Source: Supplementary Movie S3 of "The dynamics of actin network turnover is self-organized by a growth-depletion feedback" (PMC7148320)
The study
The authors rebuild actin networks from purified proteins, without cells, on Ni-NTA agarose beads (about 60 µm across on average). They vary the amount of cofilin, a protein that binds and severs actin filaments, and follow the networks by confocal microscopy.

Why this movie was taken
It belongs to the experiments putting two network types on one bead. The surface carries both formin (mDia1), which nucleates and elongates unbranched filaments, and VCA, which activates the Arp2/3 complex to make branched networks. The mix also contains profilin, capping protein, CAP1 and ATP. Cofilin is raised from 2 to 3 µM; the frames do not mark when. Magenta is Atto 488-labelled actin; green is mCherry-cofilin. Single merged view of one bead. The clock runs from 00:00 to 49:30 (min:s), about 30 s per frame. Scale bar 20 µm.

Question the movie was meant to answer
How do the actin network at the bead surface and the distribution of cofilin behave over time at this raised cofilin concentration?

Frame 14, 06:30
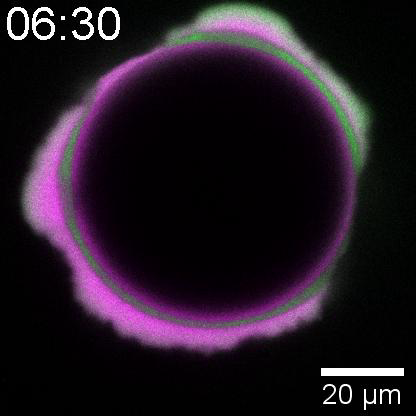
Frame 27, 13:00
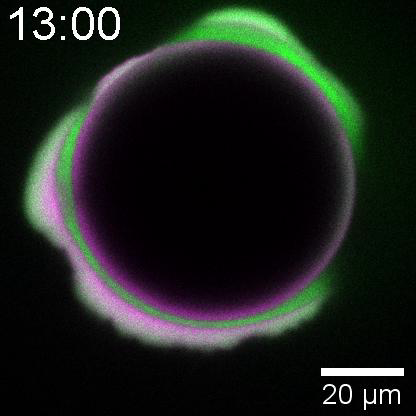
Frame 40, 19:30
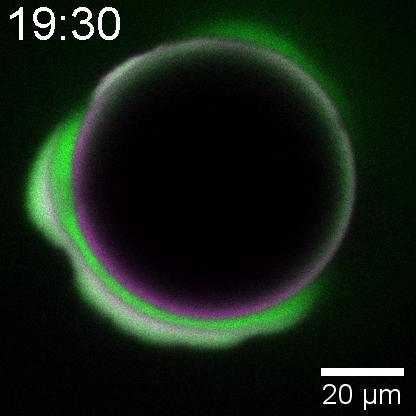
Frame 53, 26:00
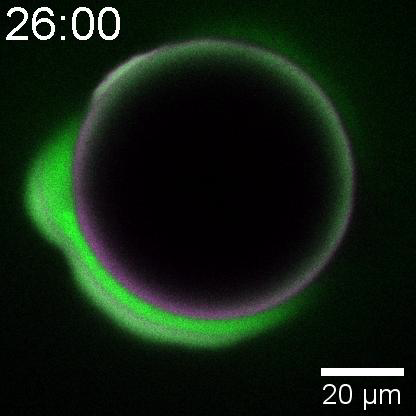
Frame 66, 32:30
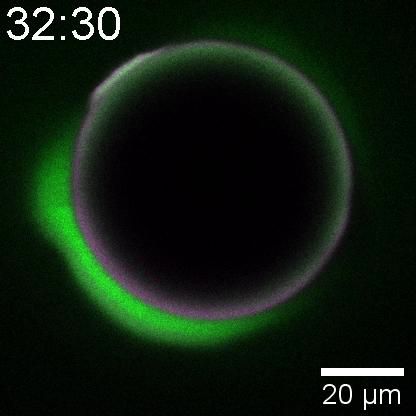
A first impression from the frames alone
A sharp break at a fixed position divides the inner layer into two segments that load and disassemble on different schedules. Seen: the inner layer is not continuous around the bead. From about 04:00 to 15:00 the segment under the side lobe is wider and partly cofilin-poor. It has an abrupt boundary toward the lobe's upper shoulder and another near the crescent. By 22:30-33:00 the contrast at the crescent side is a clear step: the crescent's inner layer is bright in cofilin and ends abruptly, while the lobe's inner layer is dimmer and fading. The break stays at about the same place for roughly half an hour, and the lobe's earlier loss stops there. Known: actin shells growing on curved surfaces build up stress and can crack. Inference: lobe and crescent may be separate shell fragments, or patches differing in age or in mDia1/VCA content, so network history rather than cofilin supply alone may set local timing. Diffusing cofilin should blur such a step unless the binding sites themselves change there. The notes describe the layer but not this break.

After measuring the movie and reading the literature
A bead-surface weak spot underlies the cofilin break
On the one bead filmed, the sharp break in the cofilin layer is the lower edge of a roughly 10 µm patch, present from the first frame over a weak spot in the bead-surface actin; what made the weak spot, and whether it causes the break, was not tested.

Tests that would settle the cause could not be run: there is no z-stack, no nucleator label and no second bead. Everything below concerns one patch on one bead.

When cofilin is raised, it first lights up an inner layer of the actin coat, and the coat then dissolves, on this flank from the left lobe's upper shoulder towards the lower crescent. The first reader saw a sharp break in that layer where the lobe meets the crescent and proposed two shell segments on separate schedules.

The break is real. In the separated cofilin channel it is the strongest local step on this flank between about 22 and 33 min. Saturation, compression blocks and a shadow do not explain it.

It is, however, one side of a patch. In early frames there are two edges, at about 164 and 180 degrees, enclosing some 10 µm. The patch is already in the first frame, above a weak spot in the bead-surface actin. In three early time windows, the patch had the weakest rim, the poorest inner cofilin and the richest inner actin of 60 overlapping positions compared. Edge and weak spot drift together by about four degrees, so the pattern stays with the bead and is not the loading front. Against this, the actin excess becomes ordinary by 28 min and the rim gap partly fills. Outside the patch, rim actin and cofilin do not covary consistently.

Separate schedules are not established, nor fully excluded. Measured as a fraction of local peak, decline across the edge shows little or no jump in the middle layer and one to two minutes further out. Measured against fixed brightness, the crescent lasts three to six minutes longer. A dimmer patch declining at a similar relative rate would give both results. Peak time jumps by about 2.5 minutes in the middle layer, but 13 of 90 other positions did as much. I withdraw my earlier statement that the patch keeps cofilin longer, because its sign depends on the measure.

A local flaw in the nucleator coating or surface is the likeliest cause, by inference only. This fits the reader's broad idea that network history matters, but gives no direct evidence for shell fragments. A crack or out-of-plane overlap remains possible; an old bleaching rectangle is unlikely.

The paper shows this bead in Fig. 4c without remarking on the patch, and Fig. S8 maps no nucleator variation. The nearest work, PMC6417862, already shows that nucleator density pattern changes local loss to cofilin. What is left as new is one accidental example with formin present, of modest interest.

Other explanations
1. Separate shell fragments or a crack. For: growing shells on beads rip (PMC2738636); by fixed brightness the crescent outlasts the patch by 6-12 frames. Against: no actin gap at the step; two-edged patch from frame 1; time to a given fraction of peak shows little or no jump in r 18-24, so a dimmer patch decaying at a similar relative rate is enough. About 12%; needs a z-stack.
2. Out-of-plane lobe overlap or slice geometry. For: one plane, pinhole 2. Against: overlap alone should raise both channels; here cofilin and rim are low while actin is high. About 14%.
3. Old FRAP rectangle. For: the paper bleaches rectangles at the bead surface with 488 lines. Against: inner actin raised, mCherry-cofilin lowered, gap lasts 49 min, paper reports recovery above 0.2 per s at 2 µM, no FRAP reported for this bead. About 4%.
4. Optical shadow, saturation or compression. Against: shadow would also lower inner actin; green band averages peak near 230; raw step rows not tied to 8-px blocks. About 3%.
5. Step is the moving front. Rejected: loss wave crosses tens of degrees, step drifts about 4 deg with the rim gap.
Remainder unknown.

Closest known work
Nearest: PMC6417862 (opened, passages): branched networks from NPF patterns of different density; cofilin is locally depleted and selectively disassembles low-density network beside denser network. Same: surface nucleation pattern sets local cofilin response. Differs: designed flat patterns, no formin. Left as new here: one accidental patch on a formin+VCA bead, cofilin-poor and actin-rich over a weak rim.
PMC5608943 (opened, passages): two-density NPF patterns give adjoining networks with a traced boundary. Differs: growth and steering.
PMC2738636 (opened, passages): stressed actin shells on beads crack. Differs: no cofilin question; no crack seen here.
PMC6586355 (opened, passages): Arp2/3 and formin bead networks with ADF/cofilin varied. Differs: assembly rates; no angular patches in passages read.

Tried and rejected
Moving-front reading: rejected. Two schedules: not supported by fraction of peak in r 18-24, but a 6-12 frame difference by fixed brightness and a small one in r 24-32, so left open. My own claim of 2-3 min longer retention: withdrawn, sign changes with measure. Peak-time jump: not beyond placebo (13/90, 47/90, 32/90). Outward transport of the pattern: apparent shift r 16 to 25 px shrank to 2-3 px when measured from the local rim; not claimed. Rim-cofilin correlation elsewhere: sign unstable. S1 control script printed nothing, rerun.

